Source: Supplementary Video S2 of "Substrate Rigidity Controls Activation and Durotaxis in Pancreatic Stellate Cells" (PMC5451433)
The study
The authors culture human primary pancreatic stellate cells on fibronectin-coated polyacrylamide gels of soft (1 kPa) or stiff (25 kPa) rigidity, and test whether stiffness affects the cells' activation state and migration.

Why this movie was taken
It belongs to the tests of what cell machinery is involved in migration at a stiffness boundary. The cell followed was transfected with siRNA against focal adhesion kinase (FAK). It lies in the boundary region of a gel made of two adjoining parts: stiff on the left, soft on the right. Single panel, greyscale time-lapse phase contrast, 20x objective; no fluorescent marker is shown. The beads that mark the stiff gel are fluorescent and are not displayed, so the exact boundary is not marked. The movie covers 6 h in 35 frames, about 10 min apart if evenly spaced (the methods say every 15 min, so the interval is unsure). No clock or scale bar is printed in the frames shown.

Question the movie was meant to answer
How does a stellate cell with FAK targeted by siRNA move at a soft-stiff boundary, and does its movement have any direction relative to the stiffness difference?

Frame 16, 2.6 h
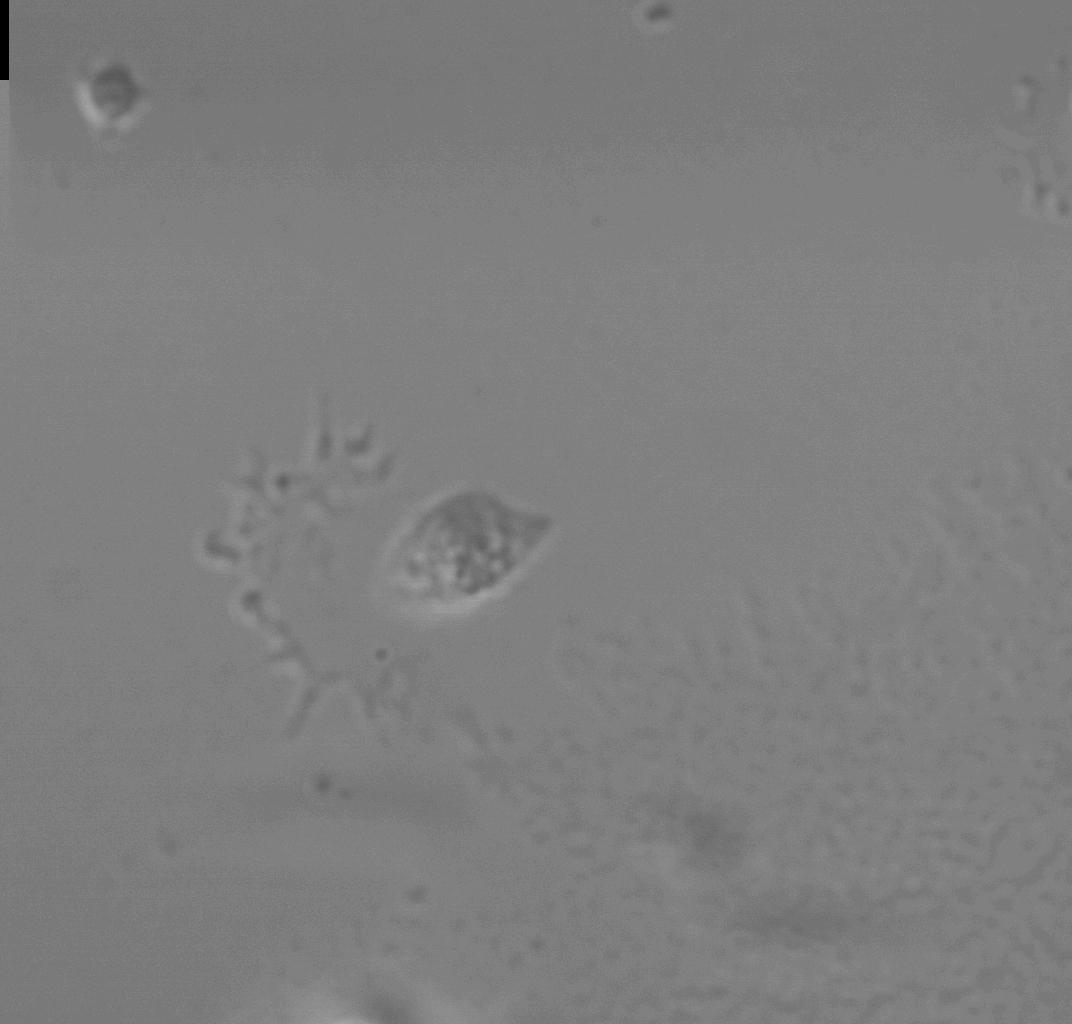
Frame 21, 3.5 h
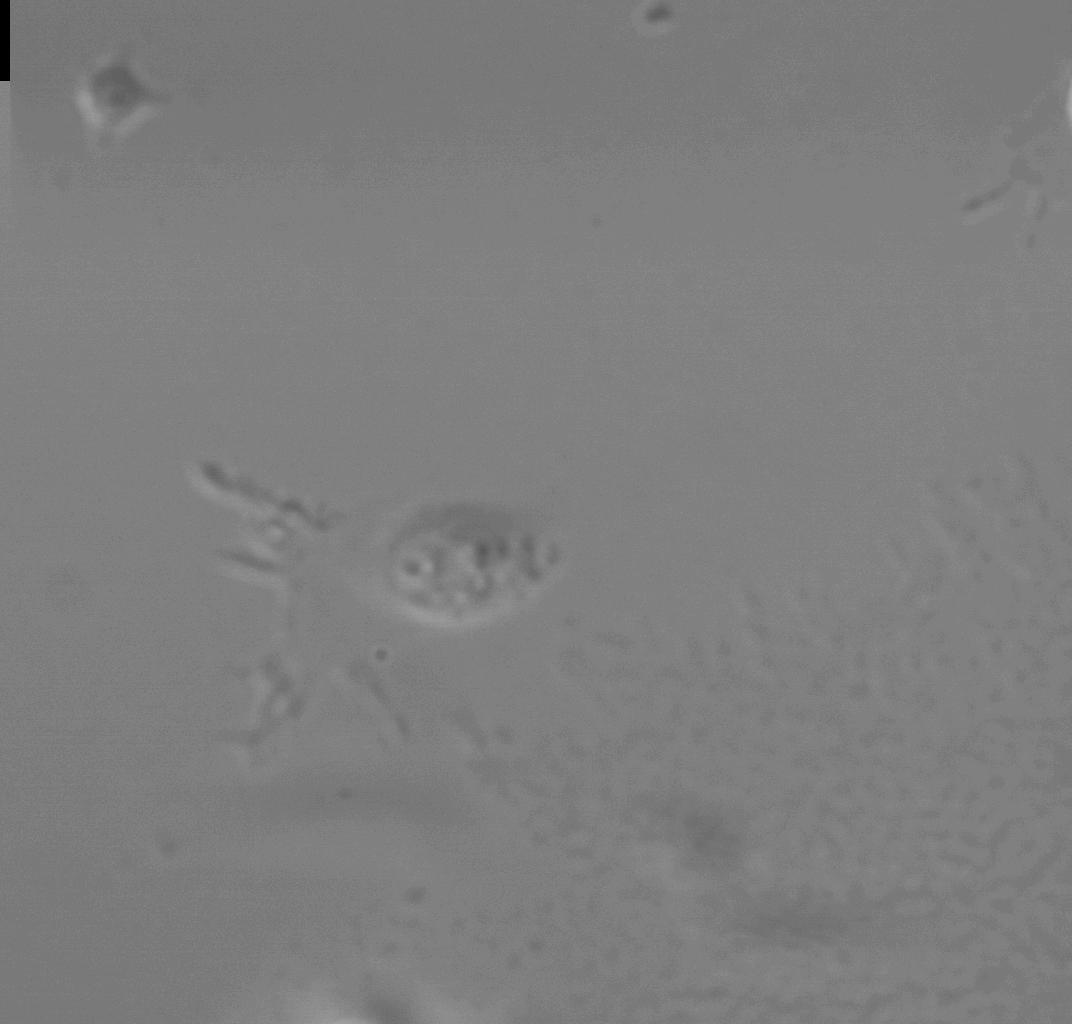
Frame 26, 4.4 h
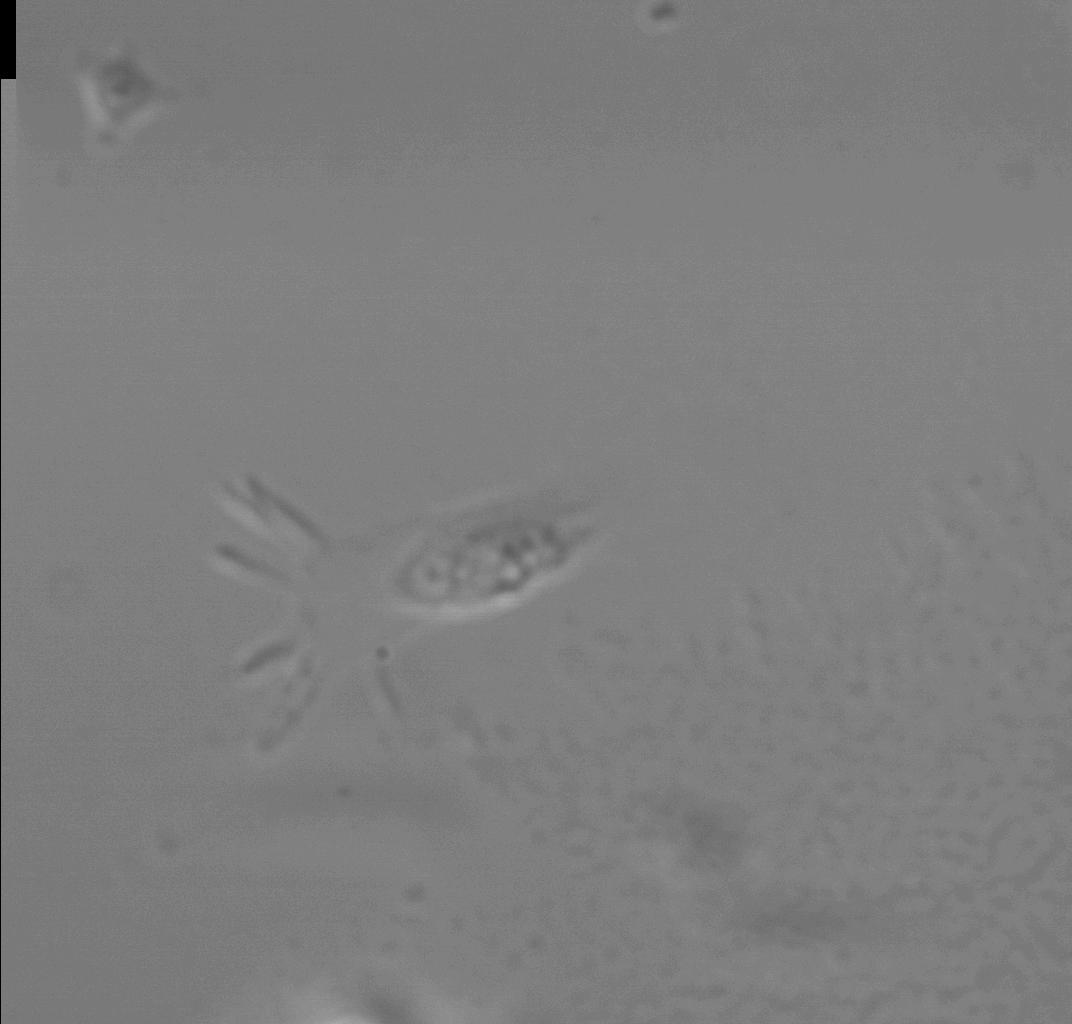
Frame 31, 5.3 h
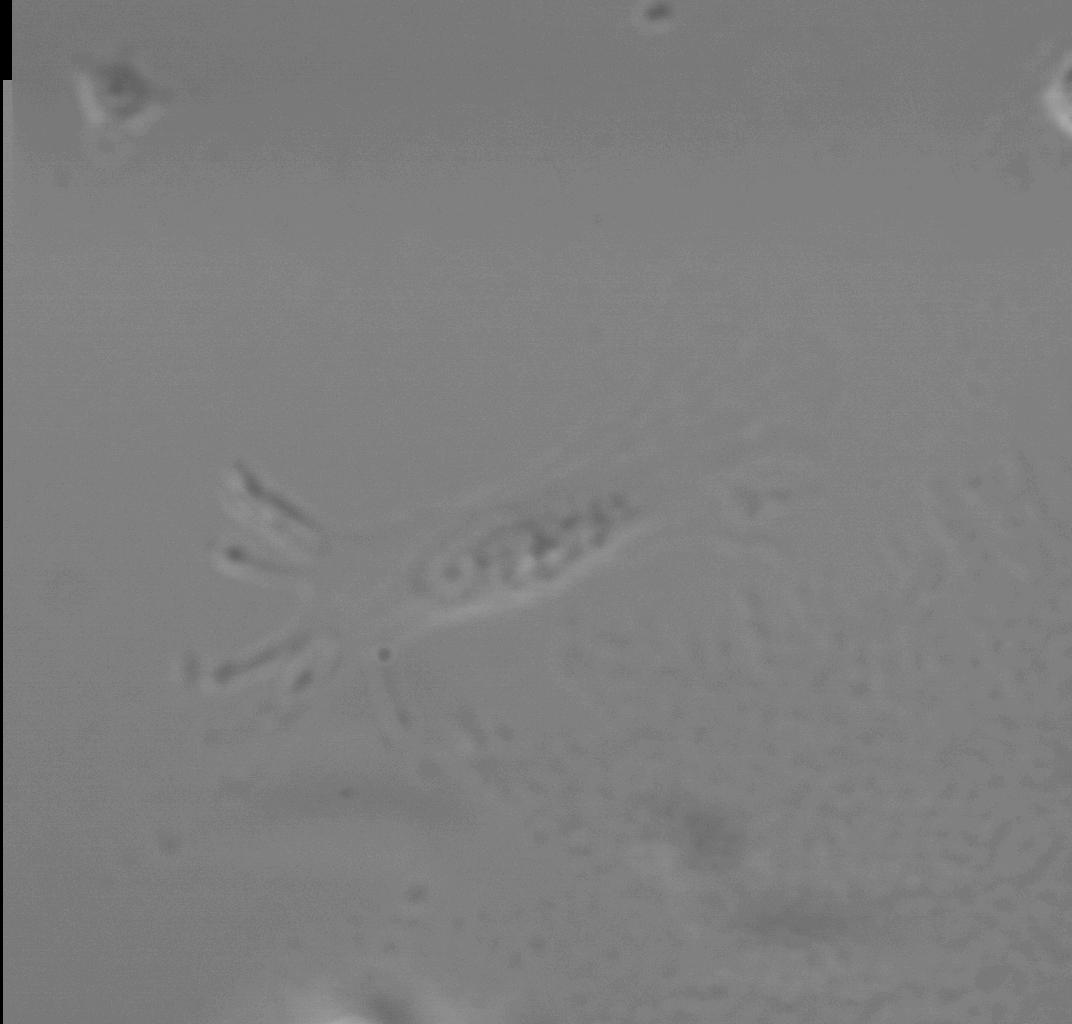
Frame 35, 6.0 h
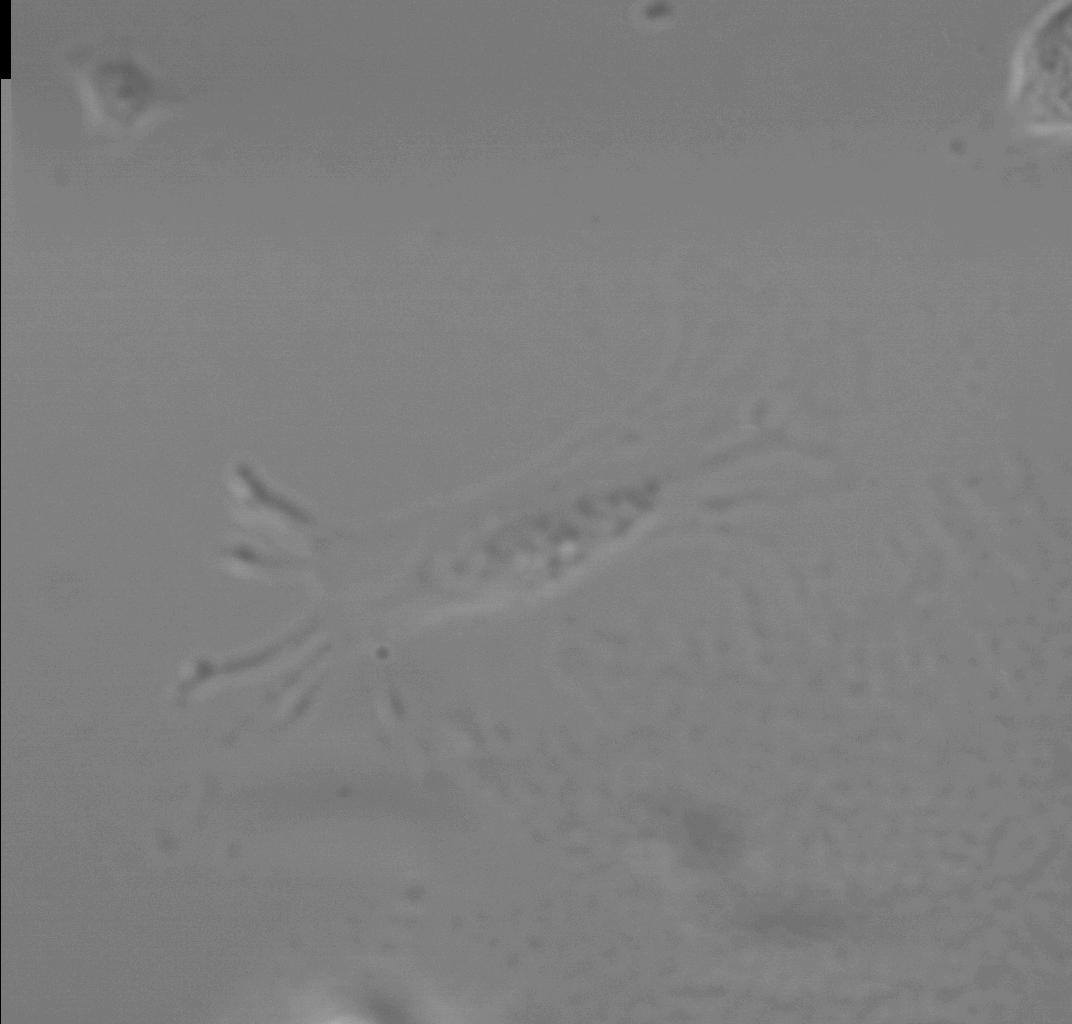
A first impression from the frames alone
Organelle order points toward soft while the lamella points toward stiff, and the later extension follows the organelles. Seen: from about 2.1 h a round, ring-like structure (probable nucleus part with nucleolus, or a vacuole) sits at the stiff-facing end of the body and dark granules gather in the middle and soft-facing half. This order is clear again from 3.0 h, when the only large protrusion is on the stiff side. From 4.8 h the new extension grows on the granule side, and by 6.0 h the granules lie in a row leading into it. Inference: the internal axis (perhaps microtubules, Golgi or endosomes) may have stayed opposite to the lamella, which could help explain why the body did not follow its front and could have foretold the later reversal. The notes treat polarity only through the cell edge.

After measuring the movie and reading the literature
Granule side did not reliably foretell protrusion
In one FAK-siRNA cell dark granules lay toward the soft side before a thin soft-facing extension appeared, but this matched only one of three protrusion episodes and the cell body was already moving to that side, so the granules cannot be said to foretell the turn.

A cell that changes direction may first turn its internal machinery, or its contents may simply be carried along. The first reader favoured the former in a stellate cell given FAK siRNA. The tests that claim needs cannot be run here: nothing is labelled, one cell can be scored, and the other two movies (0 of 2) show no comparable order.

Part of the observation stands. A round spot lies toward the stiff-facing end in 19 of 19 scored frames. By eye, large dark granules lie mid-body to soft in frames 13-15 and 18-27, and line up toward the extension by frames 31-35. My dark-blob centroid gives a weaker picture, -0.01 to +0.07 through frame 27 and +0.24 at the end, but it includes the spot and shading. It cannot decide whether granules or edge moved first.

The order is not new at 2.1 h. A bright spot sits at the same end from frame 1 and becomes dark-centred between frames 13 and 14, after focus drift and at a stage jump. Whether the later ring is that droplet defocused or a nucleolus remains open.

Nor does granule side reliably match protrusion. Of three episodes, one extends on both sides (frames 9-10), one spreads mainly to stiff, opposite the granules (12-15), and one goes to soft (17-35). In the last, the dense body edge moves softward from frame 17, before the thin processes seen around frames 26-28. The claim of foretelling is therefore unsupported, though not excluded: granules were by eye soft-sided before this regrowth.

The best account, at about 65%, is respreading on the old tail side with stiff-side claws still attached, and contents stretched along the axis. The tail retraction, edge movement and claws are seen; anchoring, passive carriage and a role for FAK are inferred. The nearest paper opened reports FAK-depleted fibroblasts that reverse toward the former trailing edge (PMC7463699), although after failed tail retraction. In RPE1 cells the initial nucleus-Golgi axis did not predict direction and trafficking followed protrusion (PMC8963884). What is left as new is one unlabelled example at a stiffness boundary.

The source passages read report x-displacement, not organelle order. Fig. 5b shows this cell with times rotated against the movie: its 2:30 h panel is movie frame 1. Similarity is 0.76 across frames 20-21 but 0.20 across 35-1, so the movie order is the continuous one. Reading reversal from the figure would mislead.

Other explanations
1. Granule side biases the next protrusion. For: granules mid-to-soft by eye before the soft regrowth and before its thin processes (1 of 3 episodes matches). Against: 2 of 3 do not give a clean match: frames 9-10 extend on both sides; in frames 12-15 the main new lamella spreads to stiff, opposite the granules, though the soft tail also persisted then. The spot's end never changes while the protruding side does. About 12%. 
2. Granules follow the protrusion by directed trafficking. For: centroid highest at the end; RPE1 trafficking follows protrusion by about 19 min (PMC8963884). Against: no labels; granules by eye already soft-sided earlier; centroid timing is contaminated. About 20%, compatible with the main account. 
3. Focus artefact. Probably explains the ring's apparent onset and part of the granule coarsening; does not explain the edge movement. 
4. Ring is nucleus with nucleolus. Fits the dot, halo and oval outline of frames 24-30; a droplet or vacuole fits frames 1-14. Undecided. 
5. Scrambled frame order in the movie: against.

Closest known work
Nearest, opened: PMC7463699. FAK-depleted Rat2 fibroblasts keep two opposite protruding ends; some migrate, fail to retract the tail, stop the front and protrude at the former trailing edge. Same: renewed protrusion at the old rear and an elongated two-ended shape. Different: uniform fibronectin, fibroblasts, and here the tail retracts first. 
Opened: PMC8963884. In RPE1 cells the initial nucleus-Golgi axis does not predict escape direction (36 cells); axis and motion align about 2 h before escape; trafficking follows protrusion by 19 +/- 11 min. Same question, with labelled organelles, no stiffness step and no FAK loss. 
Abstract openings only: PMC6373915, PMC10739161 and PMC12136172. 
Left as new: only a single unlabelled example in a stellate cell at a stiffness boundary.

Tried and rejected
My first wording, that granules shift only after the edge moves, is withdrawn: it rested on a centroid contaminated by the spot and shading, and the granules look soft-sided earlier by eye. My wording that the extension began two hours before 4.8 h is narrowed to the dense body edge; thin processes appear around frames 26-28. Automatic body masks failed in low-contrast late frames. Left-edge tips were unstable because of claws and a fixed debris dot. A first similarity script returned nothing and was replaced.

